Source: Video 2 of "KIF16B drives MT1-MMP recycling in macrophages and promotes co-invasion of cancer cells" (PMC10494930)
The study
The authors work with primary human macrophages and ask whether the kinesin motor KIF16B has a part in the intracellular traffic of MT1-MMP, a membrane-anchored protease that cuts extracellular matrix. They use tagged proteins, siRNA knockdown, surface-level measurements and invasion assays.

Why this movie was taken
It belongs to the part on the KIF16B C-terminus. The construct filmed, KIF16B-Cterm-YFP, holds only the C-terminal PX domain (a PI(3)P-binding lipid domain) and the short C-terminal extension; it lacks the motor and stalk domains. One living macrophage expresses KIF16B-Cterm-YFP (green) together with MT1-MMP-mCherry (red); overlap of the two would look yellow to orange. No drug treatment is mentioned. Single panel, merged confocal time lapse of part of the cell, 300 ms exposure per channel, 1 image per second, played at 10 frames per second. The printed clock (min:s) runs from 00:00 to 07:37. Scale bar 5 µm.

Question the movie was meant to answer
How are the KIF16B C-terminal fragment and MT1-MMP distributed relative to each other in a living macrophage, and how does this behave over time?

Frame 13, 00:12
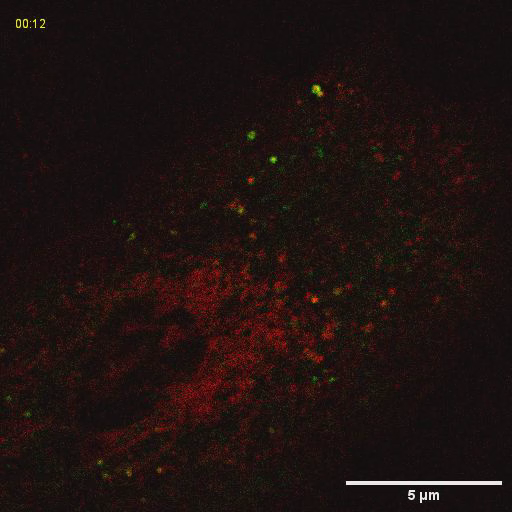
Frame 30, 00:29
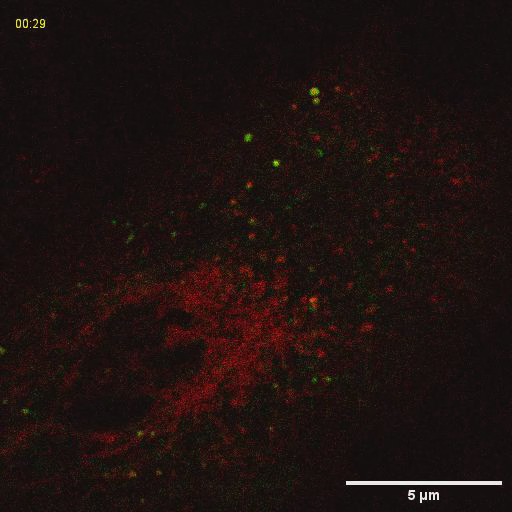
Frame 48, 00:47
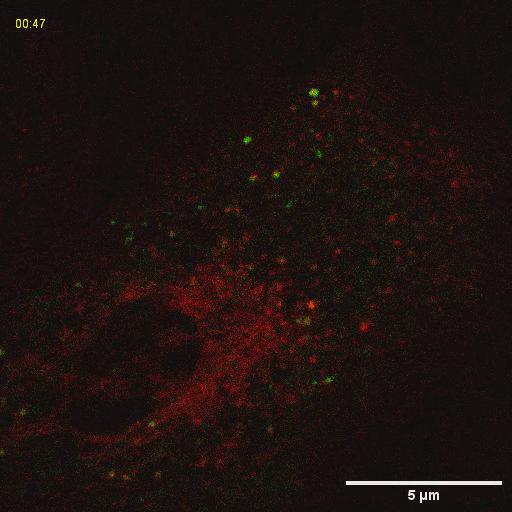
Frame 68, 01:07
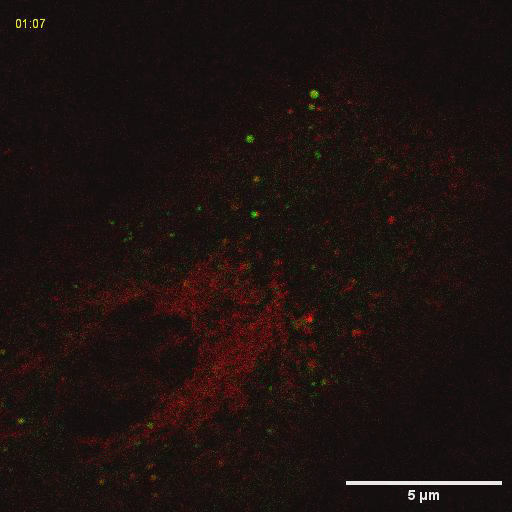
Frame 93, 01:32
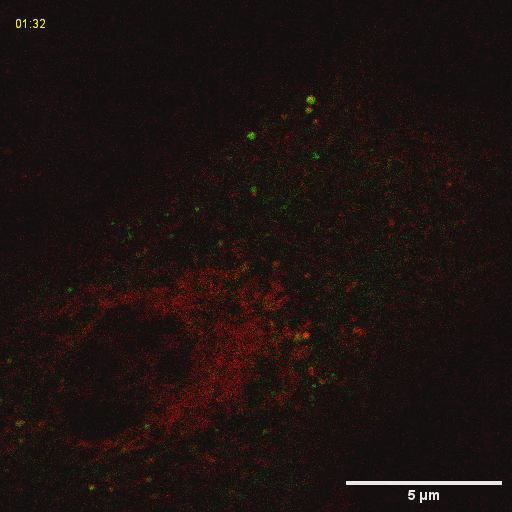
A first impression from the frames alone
Long runs of fragment-bearing endosomes go inward and never clearly outward. Frames: the earlier count gave 17 of 23 straight stretches pointing toward the nucleus, 6 skirting it and none outward; only short slips back were seen. Established: full-length KIF16B moves early endosomes toward microtubule plus ends and its PX domain binds PI(3)P. Inference: the motorless fragment could displace endogenous KIF16B from these membranes and leave dynein unopposed. Alternatives are retraction of this end of the cell, a normal inward bias of maturing endosomes, or tracking only bright puncta.

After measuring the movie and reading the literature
Vesicle runs mostly inward, but not all
In the front part of this one macrophage, 27 of 32 longer runs of vesicles carrying a motorless piece of the motor KIF16B went inward and 4 went outward; a reviewer of the paper had already noted the inward movement, and no control movie shows whether the fragment causes it.

What cannot be tested comes first. There is one cell. No movie shows these vesicles without the fragment, with a mutant PX domain or with dynein blocked, and microtubule polarity was not imaged. Whether the fragment causes the bias is open.

What is seen: KIF16B normally carries endosomes toward microtubule plus ends, usually outward. In the front of this cell, vesicles bearing its motorless tail mostly run inward. The imaged part of the cell itself slides inward by a few pixels per minute, which explains the slow creep of several bright vesicles. With that removed, front runs of at least 0.5 µm were 27 inward, 1 sideways and 4 outward; by track 26 to 4, and 21 to 3 when only runs about ten times faster than the drift were kept. The result does not depend on the chosen centre, and the tracker has no preference for inward motion (reversed movie; injected long runs). Dim vesicles are less clear, 8 to 3.

"Never outward" is too strong. Two of the four front outward runs were checked in kymographs and are real. At the rear the answer depends on the reference: toward the juxtanuclear cluster, 19 in and 14 out; toward the nucleus, 14 in, 20 sideways and 1 out. By the nucleus the whole-cell count, 41 in, 21 sideways and 5 out, comes close to the first reader's.

Cause: inward bias is what cells with normal KIF16B also show. Dynein drives most long inward movements of early endosomes (PMC3167862), and early phagosomes of macrophages have a slight retrograde bias with KIF16B on board (PMC11130734). One comparison inside the movie leaned toward the fragment: MT1-MMP vesicles with it ran 47 in to 12 out, without it 28 to 20 (p = 0.02; by track p = 0.01). Matched for brightness it became 22 to 5 against 17 to 10, p = 0.22. The trend keeps its direction but no longer stands as evidence. The full-length clip is no help: 5 of 9 short displacements go to the edge, 1 inward, 3 sideways.

In print: a reviewer wrote that the vesicles in this movie move toward the nucleus and asked what drives them; the authors named dynein and kinesins-1 and -2 and put this in the video legend. In Fig 3F, 2 of 3 marked vesicles move inward. What is left is a count, the outward runs and the front/rear difference in a single cell. Interest is low.

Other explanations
1. Fragment displaces KIF16B and leaves dynein less opposed (first reader), about 25%. For: the fragment does not overlap endogenous KIF16B (Fig S2A-C) and surface MT1-MMP falls to 73 vs 131 (Fig 3G, Table S1). Red puncta in front, >=10 px: with fragment 47 in, 12 out; without 28 in, 20 out; p = 0.02 per run, tracks 42:8 vs 36:23, p = 0.01. Against: brightness-matched pairs 22:5 vs 17:10, p = 0.22, and at >=15 px 10:1 vs 7:4, p = 0.31; brightness bins p = 0.04 to 1.0. Direction stays the same but is not significant. Many cuts were tried without correction. Fragment-free puncta may be another carrier class. Outward fragment-bearing runs persist.
2. Retraction alone, about 5% for the long runs: real, but about ten times too slow.
3. Bright-puncta selection alone, about 5%: the bias survives automatic tracking of all puncta, but dim ones are not significant (8:3).
4. Reference point (modifies the 'never outward' part, no separate probability): nucleus gives 5 of 67 runs outward, cluster 18 of 67, at >=15 px.

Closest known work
Nearest: PMC10494930, the source (text passages, figures and review file opened). Same movie, inward movement stated by a reviewer, motors named by the authors. Left as new: a drift-corrected count in one cell, the outward runs, and the front/rear difference.
PMC3167862 (opened): GFP-Rab5 early endosomes in HeLaM/RPE; dynein drives 85-98% of long inward movements; outward tracks also occur. No KIF16B fragment.
PMC11130734 (opened): J774A.1 macrophage early phagosomes, slight retrograde bias with KIF16B present. Bead phagosomes, no fragment.
PMC8353518 (opened): KIF16B PX domain alone binds endosomal vesicles in neurons. The passages read do not deal with run direction of a motorless tail.
PMC10662051 (search abstract only): dynein plus KIF16B on artificial vesicles gives runs and reversals.
Hoepfner 2005, cited by the source, not opened.

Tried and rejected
Drift as cause of the long runs: rejected by correction and speed cuts. Tracker direction bias: rejected by time reversal and injected runs. Choice of centre: front result stable. Duplicate or spliced frames: none, frame differences 3.7-4.6. Bleaching: red mean falls about 13%, green stable; bias in all thirds. Fragment-specific bias: not significant once brightness is matched. Complete absence of outward runs: rejected by 2 front kymographs, and by 4 rear ones if the cluster is the reference. V1 as a full-length control: unusable. Two scripts failed (memory in a check, import) and were redone.

